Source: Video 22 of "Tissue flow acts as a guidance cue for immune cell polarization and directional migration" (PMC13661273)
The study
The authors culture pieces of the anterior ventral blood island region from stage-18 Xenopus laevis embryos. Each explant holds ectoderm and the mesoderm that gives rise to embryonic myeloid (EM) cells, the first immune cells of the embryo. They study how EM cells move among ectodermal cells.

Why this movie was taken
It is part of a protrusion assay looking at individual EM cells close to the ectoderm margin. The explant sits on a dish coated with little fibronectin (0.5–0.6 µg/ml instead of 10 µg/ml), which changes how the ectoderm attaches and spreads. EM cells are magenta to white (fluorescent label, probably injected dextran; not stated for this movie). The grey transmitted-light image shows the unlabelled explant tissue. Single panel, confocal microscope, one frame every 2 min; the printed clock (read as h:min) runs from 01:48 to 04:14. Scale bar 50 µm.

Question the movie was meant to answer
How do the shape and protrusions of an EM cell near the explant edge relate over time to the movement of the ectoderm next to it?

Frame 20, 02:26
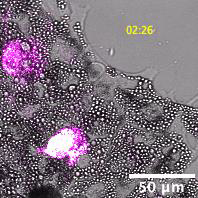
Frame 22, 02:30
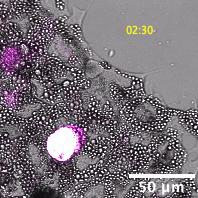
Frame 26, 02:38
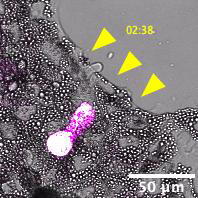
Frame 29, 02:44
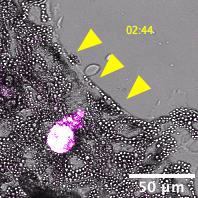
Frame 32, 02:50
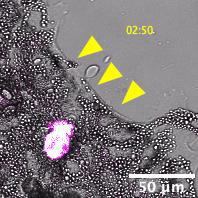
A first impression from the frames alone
Largest EM arm starts within minutes of the ectoderm edge losing its anchors, and grows against the tissue flow. Frames: at 02:30-02:32 the EM cell is nearly round with only a dim rim. The pointed edge anchors are gone by about 02:34 and the margin then retracts fastest. By 02:38 the cell has a roughly 25 µm arm toward that margin, which collapses by 02:44. Expected: shortening tissue should shorten a passive cell lying along the same axis. Inference: sudden loss of edge tension may open space, change cortical pressure or trigger a mechanosensitive response. Fast ectoderm movement of either sign, not only spreading, could then start EM protrusion, while only spreading lets it become migration. An intrinsic cycle that coincides by chance remains possible.

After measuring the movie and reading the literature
Immune cell reaches out while tissue pulls back
In one recorded frog immune cell, a long arm grew towards the tissue edge just as that edge slipped and pulled back, and was mostly withdrawn about ten minutes after it appeared; whether the slip caused the arm cannot be told from this single event.

What could not be tested comes first. This is 1 arm, in 1 cell, in 1 movie. Cause needs many release events aligned to retraction onset, and none of the 4 other movies opened allowed that. The paper's figures could not be viewed.

The event itself is real. Around 02:30 the tracked immune cell is compact, with a dim lobe facing the explant edge. A filament holding that edge is present at frame 22 and gone at frame 23. An arm appears at frame 24, stretches the cell from about 30 to 51 µm by frame 26, and is mostly withdrawn by frames 29-30. Its front advances about 18 µm in 6 min while neighbouring ectoderm flows inward at roughly 1 µm/min. Dragging would have carried the tip the other way, so active growth is the natural inference, though no actin marker shows it. It is the longest shape in the movie only narrowly: 46-47 µm is reached later.

The causal reading is weak. Only 1 of 2 fast-retraction spells contains an arm; in the earlier one, peaking at about 1.1 µm/min, the cell shortened by 11 µm. In the later spell the arm grows in the first 10 min and collapses in the next 10, at nearly the same edge speed. The front lobe was swollen at frames 19-21, before the filament went, although it shrank again first and frame 20 is suspect. Absolute flow correlates with length, but length leads, and the rate of lengthening does not follow flow. In favour of a trigger, a lengthening this large follows only 9% of starting frames. The two other lengthenings occur during outward flow, so they do not prove an intrinsic rhythm. Tissue does shorten along the cell's axis, which keeps squeezing alive as a minor rival.

Video 13 is too coarse: no effect of retraction, but none of spreading either. Video 14 shows vectors, Video 23 is a short optogenetic experiment, and Video 24 was not examined.

The paper uses this movie for protrusion collapse on retraction, over 22 events. Its text does not mention that this arm arose during retraction. A window of 12 frames before furthest retraction would start at frames 27-31 here, after the onset. The nearest outside paper reports more germ-cell blebbing when neighbouring ectoderm contracts less.

My view: a genuine outward arm during retraction, not mentioned in the text I read, with perhaps one chance in five or six that edge release provoked it. Realigning the authors' 22 events to retraction onset would be a cheap check.

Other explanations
1. Edge release triggers the arm by lower resistance, opened space or a tension change (about 20%). For: order filament loss (22 to 23), arm (24), fastest edge movement; precedent that lower contractility of surrounding ectoderm raises germ-cell blebbing (PMC10110502). Against: 1 event; front lobe beforehand; only 1 of 2 fast-retraction spells has an arm.
2. Cytoplasm squeezed out of the body by compressed tissue (about 14%). For: tissue does shorten along the axis at frames 23-26, and a bulb on a neck fills as the body shrinks. Against: compression along the axis should widen the cell sideways, not push an arm along the axis; the arm collapses while the edge still retracts at over 1 µm/min.
3. Focus or z change revealing an arm already there (about 9%). For: the upper cell fades at frames 19-22, frame 20 looks odd in both cells, and the arm first appears dim and yolk-textured. Against: ectoderm texture tracks through frames 23-30 (correlations mostly 0.6-0.8) and the tip advances step by step.
4. General rule that fast ectoderm flow of either sign starts protrusion (about 7%). For: absolute flow correlates with length, 0.57 at zero lag. Against: the peak (0.61) has length leading flow by about 4 min; about three episodes only; correlation of absolute flow with the rate of lengthening is -0.03 at zero lag and negative when flow leads; shortening during fast inward flow at frames 1-10 and 27-32.

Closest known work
PMC13661273 (source, opened): same movie and the collapse half of this event; contraction flow drives protrusions with the flow. Left as new: that in this one event the arm itself forms during retraction and against the flow.
PMC10110502 (opened at passages; nearest outside paper): zebrafish germ cells bleb more often in ectoderm of lowered contractility. Same: mechanics of surrounding ectoderm set protrusion frequency of an embedded cell. Differs: steady genetic change, blebs, no edge release, no direction against flow.
PMC6478854 (opened at passages): macrophages migrate towards a dynamic pulling source in collagen. Same: immune cell responds to deformation around it. Differs: matrix rather than cells, towards the source, hours.
PMC9337749 and PMC6391022 (abstracts only, not opened): bleb mechanics; bleb filling by cytoplasm moving within the cell.

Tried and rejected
Segmentation and length in all frames; kymographs; local PIV; lagged correlations, rejected as evidence of cause; scan over starting frames as a chance check, weak because it is one autocorrelated trace; front-lobe area before release; Video 13 flow-elongation test, first run returned nothing, second had no working positive control. My earlier draft said the flow difference along the axis was small and noisy; a check shows shortening, so that is corrected. Automatic tip angle flips to the rear in some frames, so length and projected front were used. Edge positions at frames 27, 63-64 and 69-70 are disturbed by arrows, debris or a passing dark object. Two searches for tissue-recoil or dewetting-triggered immune protrusion found no closer paper.

